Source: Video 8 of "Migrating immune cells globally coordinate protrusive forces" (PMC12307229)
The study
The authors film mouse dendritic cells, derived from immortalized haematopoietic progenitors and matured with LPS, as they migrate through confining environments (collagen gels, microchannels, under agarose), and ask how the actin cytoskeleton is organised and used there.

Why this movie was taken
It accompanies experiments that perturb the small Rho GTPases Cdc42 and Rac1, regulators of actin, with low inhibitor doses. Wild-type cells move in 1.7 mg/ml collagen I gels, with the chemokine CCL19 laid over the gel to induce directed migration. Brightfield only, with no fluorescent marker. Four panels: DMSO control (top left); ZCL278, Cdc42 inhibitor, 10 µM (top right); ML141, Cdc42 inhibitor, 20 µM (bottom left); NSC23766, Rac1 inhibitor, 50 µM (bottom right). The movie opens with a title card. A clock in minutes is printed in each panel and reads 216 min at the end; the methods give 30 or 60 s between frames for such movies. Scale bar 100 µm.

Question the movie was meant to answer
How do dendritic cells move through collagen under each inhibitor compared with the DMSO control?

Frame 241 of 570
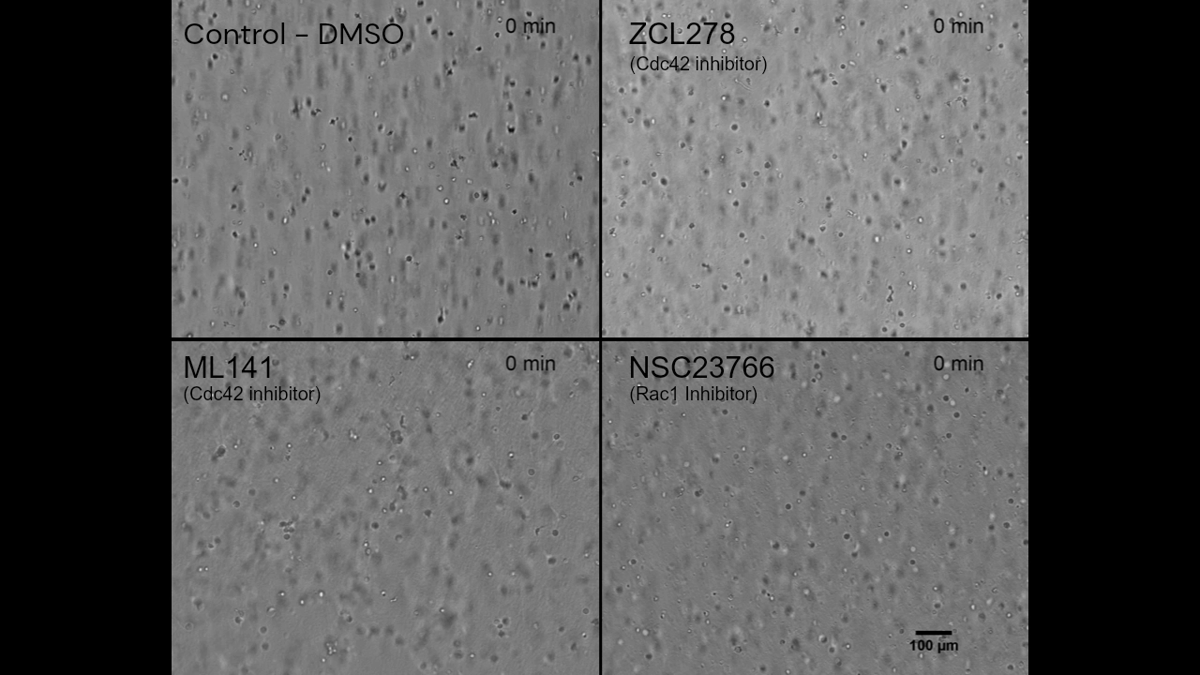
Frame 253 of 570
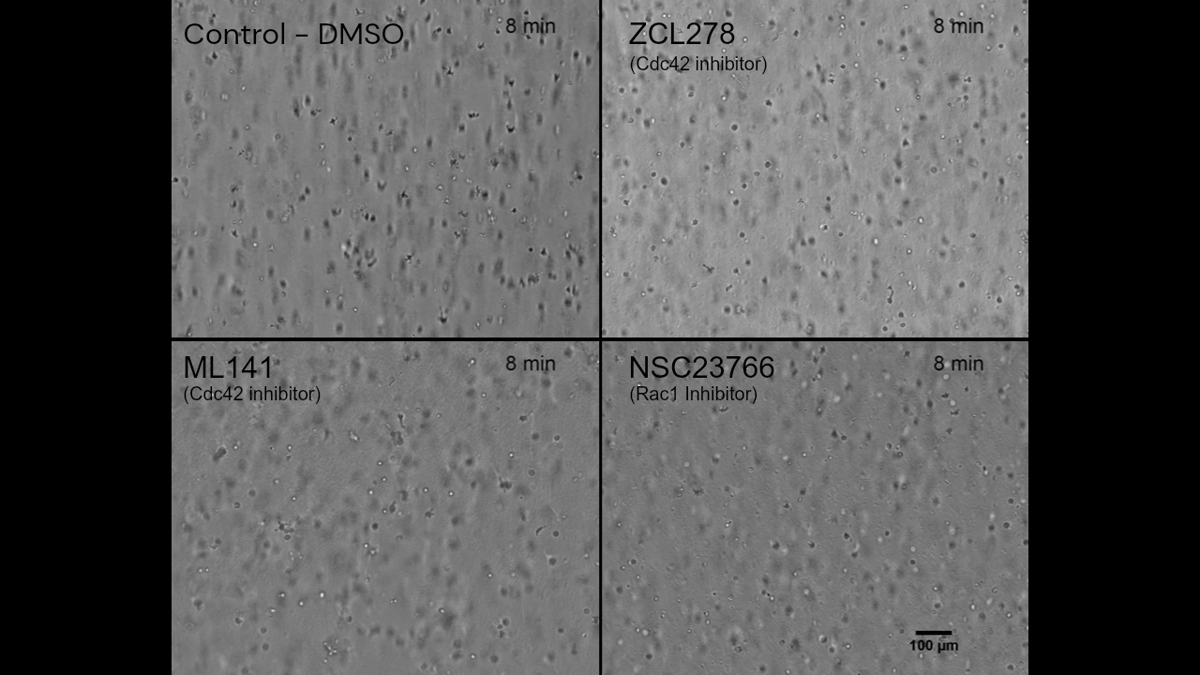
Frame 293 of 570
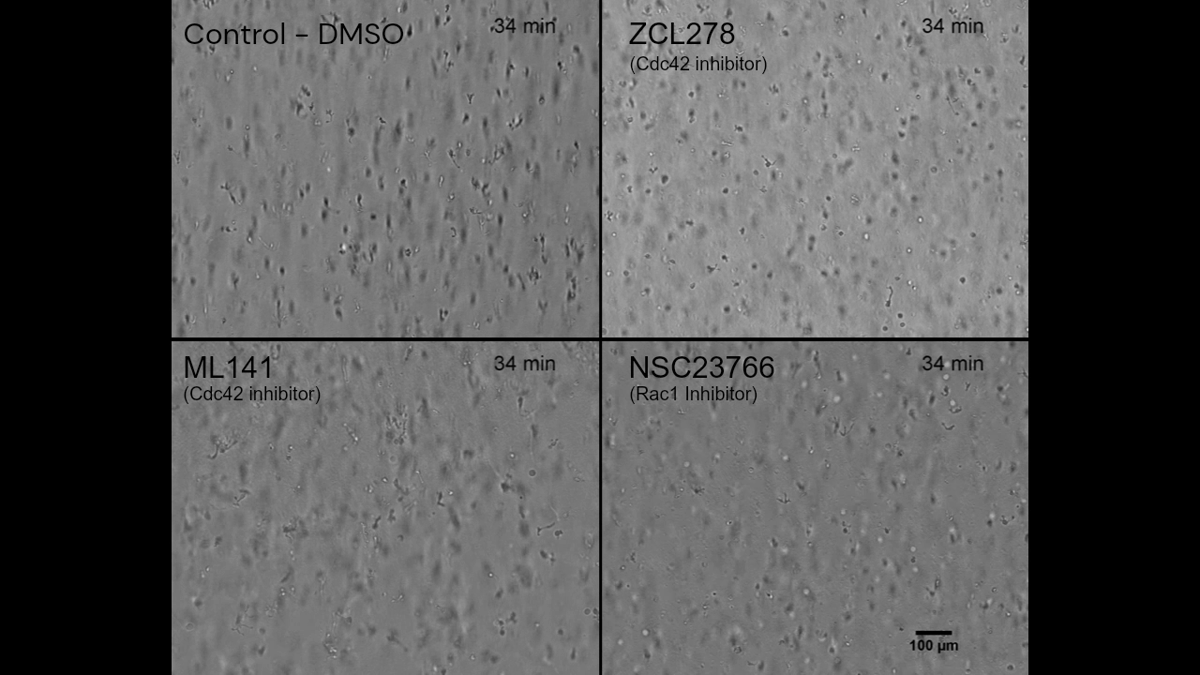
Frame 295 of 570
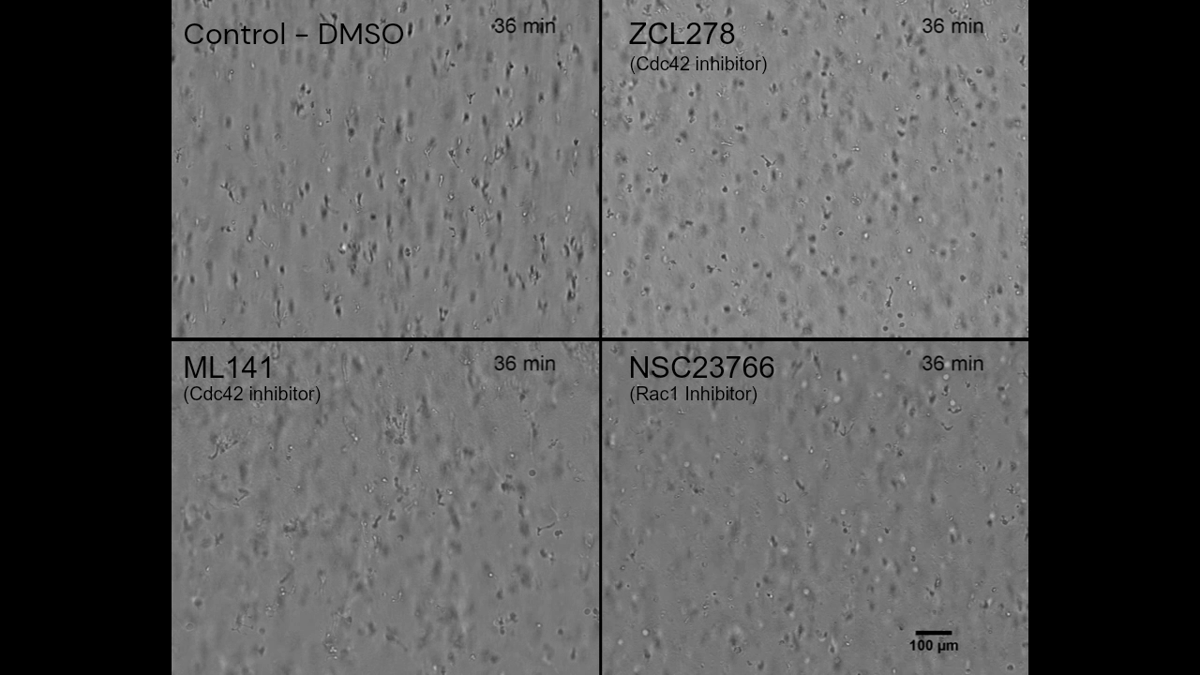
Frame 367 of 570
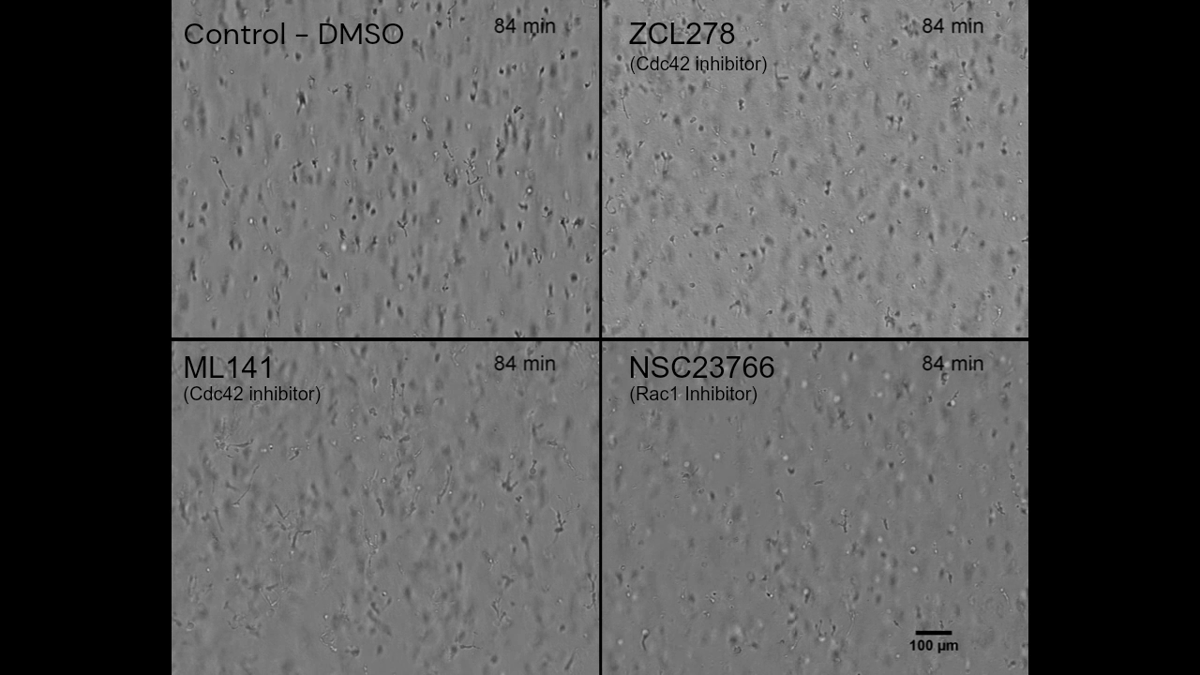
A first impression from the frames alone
The Rac1-inhibited field progressively loses discernible cells, mostly from within the field. Seen: the NSC23766 field thins from 0 to 216 min. The notes record fewer than half the starting cells at the end, while DMSO and ML141 numbers hold and ZCL278 falls modestly. Most tracked cells vanish inside the field rather than across its leading edge, and few cells there travel, so in-plane emigration is a poor explanation. Inference: cells may move or settle out of the imaged depth, lose contrast, or die. A Rac1-dependent difference in vertical movement would be new; toxicity would change how the low speed is read.

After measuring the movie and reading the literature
Rac1-inhibited gel loses most visible cells
In the single film of dendritic cells given the Rac1 inhibitor NSC23766, detectable cells fall by about two thirds over 3.6 hours while the untreated field stays constant, and the loss happens inside the picture; whether those cells die or leave the imaged depth is untested.

Cause first: nothing in this movie tests whether cells die, and the best available rate test did not find that each cell is lost faster than in controls. What is solid is the thinning. In the one NSC23766 field, detections fall from 363 to 110, a ratio of 0.25-0.33 over three thresholds, while DMSO and ML141 hold and ZCL278 loses about a fifth. The frame does not shift, grey level is stable, and the remaining cells keep their contrast. Some early loss is optical: a fine texture clears and round, lens-like cells flatten. ML141 does the same without thinning, and most NSC loss comes later.

Sideways departure is too small. Mean movement adds up to 51 um, and 40 of 47 net track losses lie inside the field. Yet the first reader's argument needs correcting. Tracks end in the interior in 74% of cases in NSC and 71-81% in controls, and the end rate per cell-minute is ordinary. What is low is the number of new interior starts. A stricter count of ends that leave nothing nearby gives 30 of 147 in NSC against 8-23 of 360-454 in controls, but an emptier field produces that by itself; after correction the rates agree.

I still place slow death or fragmentation slightly ahead (0.4) of net exit from the imaged depth or lack of replacement (0.35). Both defocus classes fall together. About 5 of 14 random empty ends in NSC leave faint granular remnants, against at most 2 of 14 in ML141, judged unblinded. A sparse talin-deficient gel does not drain, whereas the Dock8-/- gel, a genotype in which the authors score death, declines by the same counter. Against it, only about 2 of 11 cells followed from 100 min clearly became remnants, debris does not pile up, and survivors crawl.

The paper reports no count or survival for NSC23766 in its text, Fig. 3, Fig. 5, Extended Data Fig. 3 or the supplements searched. Extended Data Fig. 3c shows displacement over six movies falling to near zero, more than the 'slight decrease' of the video title. Missing cells could contribute; this is inference.

The nearest drug result I opened is apoptosis of leukaemia cells under NSC23766 (PMC9405324). What is left is one unreplicated, unreported decline in dendritic cells in collagen: a caution about reading the low speed, not evidence of a Rac1 function. A viability dye with z-stacks, and Rac1 knockdown, would decide.

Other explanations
1. Net exit from the detectable depth, or failure of replacement from other depths by slow cells (0.35). For: reduced interior starts, ordinary end rate, some cells blur before loss. Against: both defocus classes fall, no shift to coarse bands; symmetric slow exchange would keep numbers, so a depth bias or gradient is needed. Untested without z-stacks.
2. Optical loss as round cells spread and texture fades (0.10 as main cause; contributes early). For: static bright spheres are lost in every panel (85 of 87 DMSO, 57/59 ML141, 79/80 ZCL, 32/37 NSC). Against: ML141 spreads too and holds number; most NSC loss is later.
3. In-plane emigration without refilling (0.05). Against: edges account for about 7 of 47 net losses; movement 51 um.
4. Chamber-specific fault such as uneven gel or focus (0.10). Frame position and contrast are stable, but with one field it cannot be excluded.

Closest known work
PMC12307229 (opened; the source): Dock8-/- DCs fragment and die in the same collagen, scored directly; differs in perturbation. PMC9405324 (opened passages; nearest drug result): NSC23766 induces apoptosis in primary AML cells; different cells, no migration. PMC7808617 (opened passages): NSC23766 or dominant-negative Rac causes caspase-dependent apoptosis in two of three carcinoma lines, no nuclear change in fibroblasts. Abstract only: PMC9436960 (Rac-deficient granule neurons die), PMC5380344 (Rac1 in engulfment), PMC11148234 (DC efferocytosis). Left as new: one unreported instance of detectable mature DCs declining in collagen under 50 uM NSC23766, cause unknown. None of 7 searches found this.

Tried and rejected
Fine-scale counts (texture and labels inflate them) replaced by clean crops. Persistence of sharp specks in NSC (7/182 bright, 9/177 dark) uninterpretable because texture is included. 'Cells vanish in the interior' rejected as NSC-specific. Raw excess of empty track ends in NSC disappears after correction for the emptier field; the correction is crude, assumes random positions and rests on 8-30 ends per panel. Loss of bright spheres with versus without a dark neighbour: NSC 25 vs 7, hazards 10.8 vs 4.4 per 1000 min; ZCL 21.8 vs 11.0; ML141 19.5 vs 14.7; DMSO 18.3 vs 25.1; optical rings may count as neighbours, so no claim.

